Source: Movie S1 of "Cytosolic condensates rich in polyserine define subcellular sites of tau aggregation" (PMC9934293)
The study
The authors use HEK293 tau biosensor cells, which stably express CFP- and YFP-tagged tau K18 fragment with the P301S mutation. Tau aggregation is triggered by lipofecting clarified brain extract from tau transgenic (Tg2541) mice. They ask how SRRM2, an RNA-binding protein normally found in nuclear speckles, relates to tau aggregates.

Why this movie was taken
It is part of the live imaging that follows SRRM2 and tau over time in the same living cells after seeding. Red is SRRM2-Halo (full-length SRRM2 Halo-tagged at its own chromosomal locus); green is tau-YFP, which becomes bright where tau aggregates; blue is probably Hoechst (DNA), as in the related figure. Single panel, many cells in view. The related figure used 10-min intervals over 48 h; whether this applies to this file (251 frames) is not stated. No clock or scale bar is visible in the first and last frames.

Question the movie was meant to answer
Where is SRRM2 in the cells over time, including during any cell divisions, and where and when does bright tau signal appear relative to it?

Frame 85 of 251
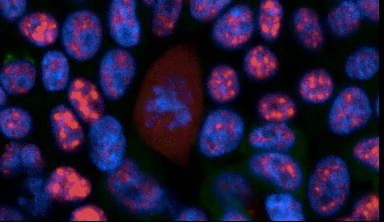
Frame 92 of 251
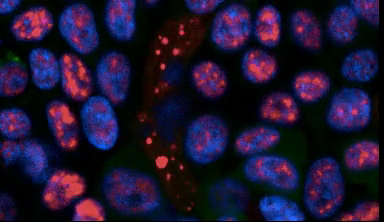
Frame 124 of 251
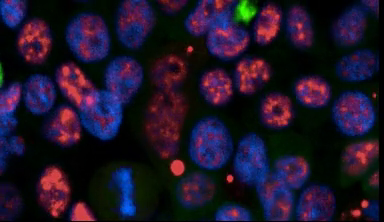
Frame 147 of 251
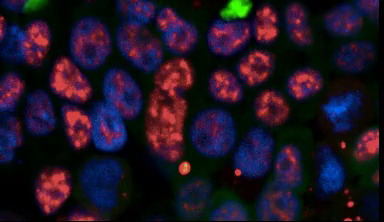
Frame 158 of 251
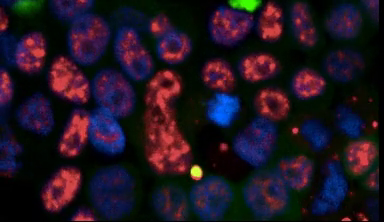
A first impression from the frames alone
The SRRM2 body that fails to dissolve later becomes the tau site, and its persistence precedes visible tau. Frames: the body is elongated near frames 100-107 and round by 121, consistent with liquid-like coalescence. Many smaller foci in the same cell disappear as SRRM2 returns to the nucleus (about 116-132), but this body remains with no bright tau through 143. Tau then starts inside it (146-150) and nearly fills it by 157-158. Inference: it may have hardened, or held a sub-visible seed, before the reporter lit up, so loss of reversibility could be an early step. Large size alone could also slow dissolution.

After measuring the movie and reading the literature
A lingering SRRM2 droplet later fills with tau
In one large cell that divided abnormally, the biggest cytoplasmic droplet of the protein SRRM2 survived while the others vanished, and tau brightened inside it hours later; but a neighbouring cell showed tau much sooner and other lasting droplets showed none, so surviving first is neither a required nor a reliable step.

The decisive tests (FRAP, labelled seeds, unseeded cells) cannot be run on these movies, so whether the body hardened or held a seed is untested. What can be judged is order and timing, in one body of one cell.

When a cell enters mitosis its nuclear speckles disperse and SRRM2 gathers in cytoplasmic granules (MIGs), which normally disappear as the protein returns to the nucleus. The giant SRRM2-rich cell of Movie S1 does this at frames 85-92 and ends with two abutting nuclei, suggesting incomplete division (inference).

The first reader's description holds. The lower body grows from 107 px to about 150-180 px by fusion and re-rounds after fusions as late as 117-118, so it was fluid then. Between 114 and 134 the nuclei refill, from 0.03 to 0.54. The upper foci, including one of about 100 px, are gone by 127-128; the lower body loses at most a fifth, and nothing if compared with its size before the last fusion. Its core shows no measurable tau through 143. Tau appears at 144-146 and is bright by 149-154, about 9 h after the body formed if the stated 10-min interval applies.

The inference is weaker. Persistence is not required: in the neighbour dividing at 150-160, specks appear at 160-164 and are tau-positive at 170-178 while its nucleus still lacks SRRM2. Nor is it reliable: four long-lived mitosis-born bodies in three movies later show tau (S1 one, S4 two, S5 one), but lasting red foci in at least two other cells do not, with identity across gaps uncertain. The lag ranges from about 10 to about 150 frames, as expected if onset depends on seed arrival or growth (inference).

Why this body survived is open. It was the largest, but the upper focus was not much smaller and dissolved completely, so size alone fits imperfectly and a hidden seed or hardening is not excluded. Red is clipped, unmixing may hide weak green, and only one plane is shown: green drops out at 162 while red remains.

The paper already reports MIG fusion, tau starting at MIGs and a likely early-step role, and Fig. 4C shows a tau-free interval. A 2025 follow-up places labelled seeds inside MIGs before growth. What is left is a one-cell contrast between dissolving and surviving MIGs. The useful test is whether MIGs holding labelled seeds outlast equal-sized empty ones.

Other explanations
1. Hidden seed or sub-visible tau stabilises the body before 128 (about 20%). For: labelled seeds localise in MIGs before growth (PMC12926022); the body resists dissolution more than the upper focus. Against: no measurable green until 144, though sensitivity is limited; seeds are not labelled here.
2. Tau-free hardening that then favours tau (about 12%). For: area is stable after about 133; the S5 body turns irregular at about 230 when little tau is visible. Against: it fused and re-rounded up to 117-118; no exchange measurement; the neighbour needed no long delay.
3. Focus or display effect creating apparent persistence or disappearance (about 8%). For: single plane, clipping, green dropout at 162. Against: the body is found in every frame 92-161 and the upper foci shrink gradually as the nuclei fill.
4. Persistence as sufficient for tau: not favoured. The lower-right S1 body is red-only in every detection 111-141 (green -0.03 to +0.03) and a red body is still seen there to about 220. Identity across gaps is uncertain and the cell may be dying or unseeded.

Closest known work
Nearest opened: PMC12926022. Same biosensor cells and bodies; fluorescent seeds localise within SRRM2+ and PNN+ MIGs and CSs, then tau grows there. Left as new: only the within-cell contrast (one surviving MIG becomes the tau site, others dissolve), in one cell; I did not view its movies or figures.
PMC9934293 (opened; source): tau starting at pre-existing fused MIGs; same, without that contrast.
PMC13524881 (opened in part): oxidised tau forms less liquid condensates and draws SRRM2 to tau aggregates; opposite order.
PMC8437436 (abstract only): MIG-derived abscission checkpoint bodies; relevant because this cell ends with two abutting nuclei; no tau.
PMC10849624 (abstract only): TDP-43 demixing in stress granules; an analogue.

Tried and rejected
- The raw green ring before 143 is not taken as tau: the display red contains green (209, 68, 71) and the core is near zero after unmixing.
- Upper-focus automatic areas after 120 mix in a nucleus; images used.
- Region peaks for the neighbour at 164-168 picked up the lower body; only 170 and 178 kept, checked against a check.
- Lower-body tracking after 161 in a check jumped to neighbours; redone in a check, where 165-166 and several later frames still fail.
- S5 automatic tracking failed; S5 statements are visual.
- The claim that the lower body shrank by a fifth was weakened: its area before the 117-118 fusion was no larger than after.
- S2 and S7 could not test the claim.

